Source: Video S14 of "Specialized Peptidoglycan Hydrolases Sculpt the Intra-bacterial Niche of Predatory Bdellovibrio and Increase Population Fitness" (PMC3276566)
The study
The authors examine Bdellovibrio proteins related by sequence to PBP4, a family of enzymes that cut and remodel peptidoglycan. They delete the genes, film the mutants attacking prey, and also make one of the proteins, Bd3459, inside E. coli with no predator present.

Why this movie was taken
It belongs to the expression experiments. E. coli TOP10 cells carry an arabinose-inducible plasmid for Bd3459 with its active-site serine 70 changed to alanine (S70A), a change predicted to inactivate it. It is the control for wild-type Bd3459. No Bdellovibrio are present. Cells lie on a 1% agarose-YT pad (no added osmotic support) with kanamycin and 0.2% arabinose, which induces expression at time 0. Single-panel time-lapse light microscopy, 100x objective, no fluorescent marker; cells appear dark on grey. The movie covers 0-6 h after induction; images were taken every 2.5 min, but the interval between movie frames is not stated. Playback 3 frames per second. The length of the black scale bar is not stated for this movie.

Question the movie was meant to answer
What happens to the shape, growth and division of E. coli while it makes the S70A form of Bd3459 on this medium?

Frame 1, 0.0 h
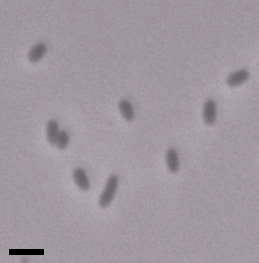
Each E. coli cell holds its rod shape with a peptidoglycan sacculus, a net of glycan strands cross-linked by short peptides that resists turgor. To elongate, the cell must cut bonds and insert new strands along its sidewall; to divide, it builds and then splits a septum at midcell. PBP4-family enzymes cleave peptide cross-links (endopeptidase activity) or trim the terminal D-alanine (carboxypeptidase activity), using an active-site serine as nucleophile. Too much cutting would probably let the wall yield to turgor, so cells could round up or burst, especially on this pad without osmotic support. Replacing serine 70 with alanine should remove the nucleophile while leaving the burden of making the protein, so this control asks whether any harm comes from catalysis or merely from expression.

At induction little Bd3459 S70A should have accumulated, and the nine or so cells are intact, evenly dense rods with smooth sides and rounded poles. Most are short, as expected of cells from a dense or slow-growing culture, though that history is a guess. One is clearly longer, perhaps further through its cycle, and two touch at an angle, possibly recent sisters. None is spherical, bulging or lysed. A single frame cannot show whether they are growing.

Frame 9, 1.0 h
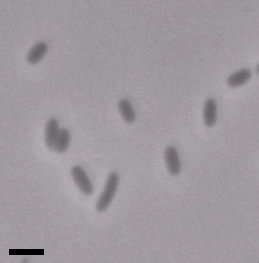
The cells have started to grow, elongating by inserting new peptidoglycan along the sidewall while keeping rounded poles and nearly the same width. Elongation is uneven: the short rod beside the longest cell has gained over a third in length, the touching pair and the longest cell about a quarter, and the separate rods roughly 10 to 20 percent.

The gain appears in two steps, 3 to 13 percent just after the start and more in nearly every cell at 1.0 h, because the movie repeats a single picture in between. The larger second step fits cells leaving lag as they rebuild ribosomes and wall precursors on fresh medium, but the true time behind each step is unknown, so the labels do not give a growth rate. Slow adaptation to the pad or the cost of induced expression could also hold growth back.

No cell has divided or shows a clear midcell constriction, so the longest one was not as close to division as its length suggested. The touching pair's members now lie more side by side.

No cell has rounded, bulged or lysed, so wall cutting and synthesis appear balanced. Bd3459 S70A is probably accumulating by now, but its level is not visible, and this is too early to call it harmless.

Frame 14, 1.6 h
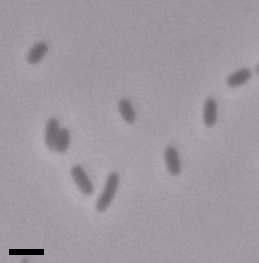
The cells have not moved on in this interval because the 1.0 h picture is still being shown: rods, contacts and even the fine grain of the background are the same, and separate exposures would not share that grain. The unchanged lengths are therefore neither a pause in elongation nor a sign that the cells failed to leave lag.

Nothing new can be said about septa, turgor or the effect of Bd3459 S70A until the next picture. At the last true time point the sacculus held its rod shape without rounding, bulging or lysis, and no cell had divided. Whether the cells go on to divide remains the real test of this control.

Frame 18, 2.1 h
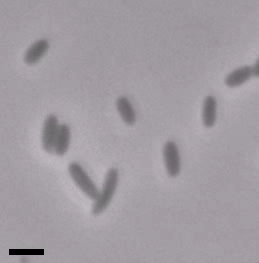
The cells have continued to elongate, and every rod gains more than it did in the previous step. Most separate rods lengthen by about 13 to 23 percent, the longest cell by about a fifth, the pair by about 20 and 28 percent, and the longest cell's neighbour by 40 percent or so. Width changes little, so new peptidoglycan is going mainly into the sidewalls, with cutting and insertion in balance. The neighbour's pole now meets the side of the longest cell, and the cell near the field edge reaches the one beyond it. Both contacts close former gaps, so neither is a division site.

If this gain built up over the labelled hour since the cells last changed, most separate rods would need about three to six hours to double and the neighbour about two, slow for *E. coli* on rich medium. The rising gain suggests they are still coming out of lag, provided the pictures are evenly spaced; the pad and the burden of expression remain possible brakes.

No cell shows a convincing septum, and even the longest remains undivided. Smooth, intact rods suggest that any Bd3459 S70A present is not loosening the sacculus, but division remains untested.

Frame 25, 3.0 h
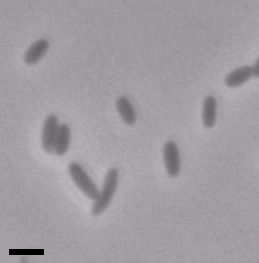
The cells give no new information over this interval, because the picture from 2.1 h is held throughout: every rod, every contact and the background grain are the same. Elongation and division have not been shown to stall, and this stretch says nothing about growth rate.

The last true time point still stands, with undivided, smooth rods, the neighbour's pole against the longest cell, and no bulge or lysis. The repeat adds no evidence that Bd3459 S70A is either harmless or growth-inhibiting; that must come from the next change in the cells.

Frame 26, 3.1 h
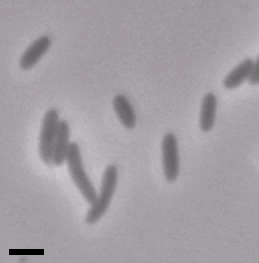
The cells are elongating faster by adding sidewall peptidoglycan while keeping roughly constant width. The touching pair and the longest cell's neighbour gain about 45 to 50 percent in length, the rod farthest from the others nearly 40, the longest cell and one separate rod about a third, and the two remaining separate rods just over 20 percent.

A 40 percent gain in the labelled six minutes would mean doubling in about 12 minutes, faster than *E. coli* is known to grow, so this growth built up over the roughly one hour since the cells last changed. On that basis the fastest cells would double in under two hours and the slowest in about three and a half. Every measured rod gains more than in the step before, as expected of cells leaving lag at different times.

The neighbour now reaches the pair at one pole while its other still presses the longest cell, and both rods curve, probably because growth against these contacts and the agarose bends them.

No cell has a convincing septum, bulge or lysis, so Bd3459 S70A is not visibly disrupting the rod-shaped wall, but division has yet to follow elongation.

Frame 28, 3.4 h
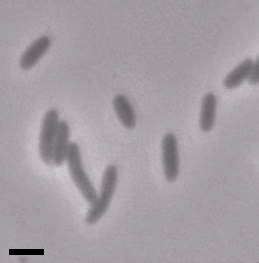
The cells are shown at the same time point as at 3.1 h: every rod, its curvature, the contacts between the pair, the neighbour and the longest cell, and the background grain are the same. This is a repeated picture, so the unchanged lengths do not mean that growth has stopped.

The interval therefore says nothing about growth rate, and it gives no new evidence that Bd3459 S70A is tolerated. Division is still unobserved in any cell.

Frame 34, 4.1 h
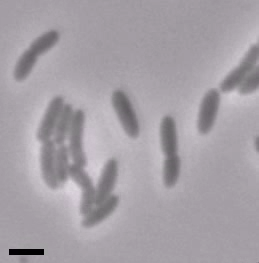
The *E. coli* cells are now dividing as well as elongating, so septum assembly and splitting work under induction. Both members of the touching pair, the neighbour and the longest cell have each apparently given two rods, with clear gaps or sharp offsets near midcell. The isolated cell far from the cluster and one of the other separate rods are constricted and kinked at midcell, probably in late division. Two other rods lengthen without a convincing septum, so the cycles are not synchronous.

Total length rises by about 80 percent in the pair's lineages, two thirds in the neighbour's and 50 to 60 percent in the two constricted cells. The longest cell's lineage gains only about 30 percent, though one daughter is partly hidden, and the two unconstricted rods about 35 and 15 percent. Spread over the labelled hour since cells last changed, the faster lineages would double in roughly 70 to 105 minutes, quicker than in the step before.

Daughters slide alongside each other and bend, probably as growth pushes them against neighbours and agarose. They remain rods; one undivided cell looks slightly broader, but none bulges or lyses. This fits S70A being tolerated, though its level is unseen, and tying any wild-type effect to catalysis needs that comparison.

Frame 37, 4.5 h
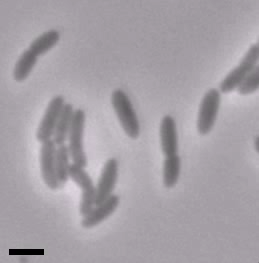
The *E. coli* cells are still shown at the 4.1 h time point: rods, contacts, the two midcell constrictions and the background grain are all the same. The constricted cells have therefore not been shown to stall; no later moment has yet been seen.

Visible growth comes in steps roughly one labelled hour apart, so rates and the order of divisions can be judged only between steps. The interval adds no new evidence that Bd3459 S70A is tolerated. Whether the isolated cell and the separate kinked rod go on to separate into normal rods is the next useful test, because it asks whether amidases and other wall-cutting enzymes can still split a septum already under way.

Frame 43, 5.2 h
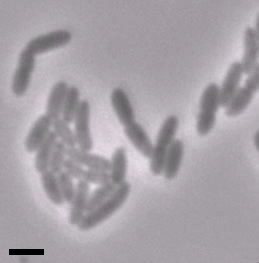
The *E. coli* cells are completing septa and separating into rods, so both cutting at the division site and sidewall growth continue under induction. The main cluster has gone from about eight rods to roughly fifteen, though overlaps make the count approximate, and the cells at the field edge have multiplied too.

Of the two cells caught mid-constriction, the kinked one has separated into unequal sisters that now lie side by side. The isolated one has folded sharply at its constriction, the bend going from about 10 to about 50 degrees, with total length up by about 40 percent. Its halves still touch, and full separation is uncertain. The middle rod has lengthened by about 60 percent and is deeply constricted. The broader rod lags, gaining little length but now showing a midcell notch.

Rods in the crowded centre look paler, probably from overlapping halos rather than lysis, since their outlines persist. Without bulging or rounding, S70A appears tolerated, assuming it is being made.

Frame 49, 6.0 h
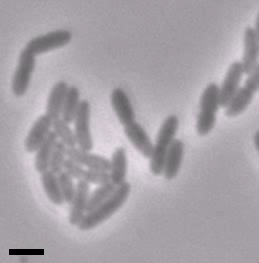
The *E. coli* cells are shown at the same time point as at 5.2 h through to the end: the isolated cell's folded halves still touch, the middle rod keeps its deep constriction, and the broader rod its midcell notch. The background grain repeats as well, so this is a held picture rather than a final arrest. It does not show whether these septa split, or whether the newest daughters grow.

Across the movie, the four founders of the main cluster produced about fifteen rods, nearly two rounds of division, although the outlying lineages lagged. Sidewall synthesis and septal splitting therefore remained coordinated without osmotic support, with no rounding, bulging or evident lysis. This fits S70A lacking harmful wall cutting, provided it was made and folded. Its level is unseen, and tying any wild-type damage to catalysis requires the wild-type comparison at matched expression.

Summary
*E. coli* keeps its rod shape by cutting and inserting sidewall peptidoglycan in balance, then builds and splits a septum to divide. At 0 h nine short, intact rods were present. By 1.0 h they were 10 to 40 percent longer, and by 2.1 and 3.1 h they had elongated further at nearly constant width, each step larger than the last in nearly every cell, as in cells leaving lag. At 3.1 h the longest had curved against neighbours and agarose, still undivided. First divisions appeared by 4.1 h: the four founders of the main cluster had become about eight rods, while other cells were constricted or still elongating. By 5.2 h the cluster held roughly fifteen rods, the kinked cell had split into unequal sisters, and the isolated cell had folded at midcell. The middle rod was deeply constricted and the broader rod notched. These late septa were not seen to finish.

The movie holds only seven separate pictures, so the standstills at 1.6, 3.0, 3.4, 4.5 and 6.0 h are repeats, not pauses. If the seven are spread evenly over 0-6 h they are an hour apart, and the true times of the last six would run nearly an hour later than the labels at which they first appear. No rounding, bulging or evident lysis appeared.

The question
While inducing S70A Bd3459 without osmotic support, *E. coli* kept its rod shape, grew and divided. Shape is best judged by comparing 0.0, 3.1 and 6.0 h, and division by comparing 3.1, 4.5 and 6.0 h. The movie answers the visible part clearly: there was no spheroplasting or lysis, and the main cluster completed nearly two divisions. It only partly answers whether growth was normal, because seven pictures blur rates and no uninduced or empty-vector cells are shown. In the paper's companion movie of wild-type Bd3459 on the same kind of pad, the cells swell by the second picture, are mostly round by the third, and later spread and break up; none of that happens here. Bd3459 is a DD-endopeptidase that cuts structural cross-links, and a related S70A variant was purified and crystallised, so the change need not prevent folding (PMC4686830). The contrast therefore points to catalysis, but this movie cannot show that S70A was made at a matched level.

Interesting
1. Lineages progressed unequally: cluster founders divided about twice, while the middle and broader rods had not clearly divided once. Cells from one culture can resume growth at different times (PMC4822139), and the arabinose system switches on at different times in different cells, depending on inducer level (PMC3935871), so lag, expression burden or plasmid content may differ. I am confident of the difference but not its cause. Tagged S70A, with uninduced controls, could test whether expression level predicts division delay.

2. Most cluster founders at least doubled in length before dividing, and the isolated cell nearly tripled before its septum was complete, so first daughters at 4.5 h were longer than the founders at 0 h. *E. coli* moved from stationary phase into rich medium transiently enlarges (PMC13018629), which could explain this; delayed division under expression is the alternative. I am fairly confident of the lengths. Tracking birth and division size with and without arabinose, from exponential and stationary cultures, would separate these.

3. The isolated cell folded at midcell while both halves lengthened. Its halves may be separate cytoplasms still joined by unsplit septal wall, or sisters touching at their poles. I am unsure which. A membrane dye, a fluorescent D-amino acid and photobleaching of cytoplasmic GFP in one half would distinguish them.

